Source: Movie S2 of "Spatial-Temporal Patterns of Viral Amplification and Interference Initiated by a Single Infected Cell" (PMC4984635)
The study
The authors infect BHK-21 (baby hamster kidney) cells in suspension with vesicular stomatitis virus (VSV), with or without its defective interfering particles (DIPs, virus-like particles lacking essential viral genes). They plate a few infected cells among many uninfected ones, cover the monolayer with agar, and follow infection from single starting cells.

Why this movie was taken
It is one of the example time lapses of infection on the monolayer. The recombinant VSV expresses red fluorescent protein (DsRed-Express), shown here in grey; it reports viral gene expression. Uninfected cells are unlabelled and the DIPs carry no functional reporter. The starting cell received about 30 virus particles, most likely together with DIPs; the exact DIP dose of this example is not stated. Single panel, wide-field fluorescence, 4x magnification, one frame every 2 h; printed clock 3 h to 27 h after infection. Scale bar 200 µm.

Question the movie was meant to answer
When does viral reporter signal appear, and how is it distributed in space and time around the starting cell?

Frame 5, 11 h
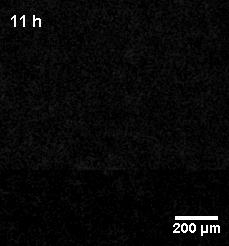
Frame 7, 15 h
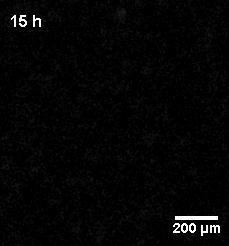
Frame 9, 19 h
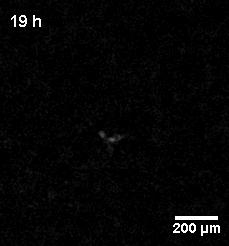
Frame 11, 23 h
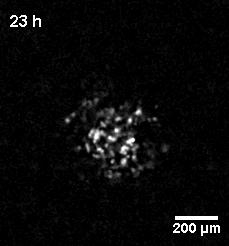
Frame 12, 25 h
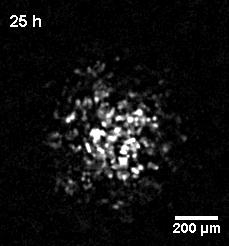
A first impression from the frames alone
Reporter appears late and in several adjoining cells at once, with no bright founder. Frames: the site is at noise level at 17 h. At 19 h about three or four adjoining cells are clear together over about 110 µm, and none dominates. Known: VSV alone makes abundant protein in BHK-21 cells well before this, and the same kind of reporter in DIP-free plaques was detected at about 7 h. Inference: the starting cell probably released some infectious virus while its own DsRed stayed below detection, so infectious output and visible gene expression were uncoupled. Alternatives are division of a silent starting cell, a founder that died or detached dark, or a weak founder hidden among its progeny.

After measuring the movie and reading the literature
Delayed plaque probably has a faint founder cell
In one virus plaque that lights up about 10 hours late, four neighbouring cells seem to switch on together, but a very faint signal already sits at one of them two hours earlier and the plaque later grows evenly around that cell, so a completely dark founder is possible but not needed.

A cell that takes up vesicular stomatitis virus together with defective particles makes virus late and poorly. The first reader saw a plaque light up late, in several cells together, and inferred a dark starting cell that nevertheless seeded its neighbours. Nothing in these files labels the starting cell or measures its virus output, so its identity is inferred, from one plaque.

The late, multicellular onset is real. At 19 h four cells 34-80 µm apart stand well above noise (peaks 59, 48, 32, 16; SD about 1.6), and at 21 h none dominates. Neither of two other recorded plaques looks like this: the normal one shows its founder alone at 7 h, the patchy one a single dominant spot from 19 h.

The site is probably not dark at 17 h. At one of the four sites, the later brightest, there is a faint peak; after correcting for the sites and frames searched, chance gives as much in about 1% of placements. It is a single frame and is not the top point at the widest smoothing. Independently, the focus later grows around this cell, 5-15 µm from its centre, as the normal plaque does around its founder, 10-21 µm. It brightens 9.6, 59, 128 at 17, 19, 21 h, against 10.3, 54, 123 for the normal founder ten hours earlier. The simplest reading is a delayed founder.

Several measurements go the other way. The second cell reaches 0.81 of the leader, against 0.36 in the normal plaque. Two neighbours rise faster than the leader, which ranks only fourth of 48 by 23 h while the normal founder is still first. A founder half as bright as the control would usually be missed: 13 of 200 found. A dark founder is therefore not excluded.

Did the founder release virus before it was visible? Probably, by inference: three neighbours are detectable within 2 h, less than the 5-7 h the reporter needs. But the normal plaque also shows three neighbours within 2 h. This is ordinary reporter lag, not evidence that defective particles separate virus output from gene expression.

The paper reports the delay, plots it per plaque (Fig 4B, up to 35 h) and shows this plaque multicellular at 21 h in Fig 2. It takes the first positive cell as the founder and does not discuss multicellular onset. The nearest later paper, PMC5600374, repeats the delay. What is left as new is the near-equal brightness of the early cells in one plaque.

Verdict: a real but mostly ordinary delayed start; the dark founder is possible, not shown.

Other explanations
1. Founder permanently below detection; all 4 cells are second round (about 15-20%). For: near-equal brightness, short apparent lags, leader only 4th of 48 at 23 h; half-bright founders found in only 13 of 200 trials at 17 h. Against: 17 h signal at the focus centre with founder-like kinetics. Untested: founder identity.

2. Clump or divided founder: several cells with the same delayed infection (about 10%). For: adjacent, near-equal cells. Against: cells were chilled to minimise aggregation and the authors saw no significant effect of proliferation; peaks up to 80 µm apart exceed touching cells of about 30 µm. No brightfield to decide.

3. Founder detached or died dark (about 5%). No evidence either way.

4. The 17 h peak is noise (p about 0.01 after search correction). Then a founder crossing threshold between 17 and 19 h still fits, as do rivals 1-3.

5. 19 h cells are an artefact: excluded. Four peaks of about 10-37 SD persist and brighten; the seam is elsewhere.

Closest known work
Nearest: PMC4984635 (opened; source paper). Same movie; reports and plots the delay. Left as new: only that in this 1 plaque the early cells are nearly equal in brightness, with no dominant founder.

PMC5600374 (opened, passages): same laboratory, two-colour VSV and DIP. Reporter detectable at 7 h without DIPs, later with DIPs; says highly interfering stocks delay and reduce viral gene expression without complete shutdown of virus production from most co-infected cells. The passages read do not describe a reporter-dark founder seeding a plaque.

PMC10484525 (opened, passages): influenza single cells; transcription and progeny output poorly correlated. Same general idea; other virus, no DIP dosing, no plaque.

PMC12153267 (abstract opening only): HSV-1 late protein level against progeny yield in sorted cells.

PMC10569632 (abstract opening only): stochastic model of DIP patches.

Ref 47, the single-cell VSV/DIP study, was not found by search and not read.

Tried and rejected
Seam, saturation and display scaling do not explain the 19 h cells. No earlier founder at 13 or 15 h. The first 15 h injection control failed because an off-site spot set the threshold; rerun away from that spot it works, 199 of 200. My first chance estimate for the 17 h peak (about 0.001 per position) ignored the search over sites and frames; corrected to about 0.01. Lags at 21 h are not used as evidence because cells rise at different rates. Lasting dominance of the leader was tested and failed: 4th of 48 at 23 h. The patchy movie's background is clipped to zero, so faint founders there cannot be judged.

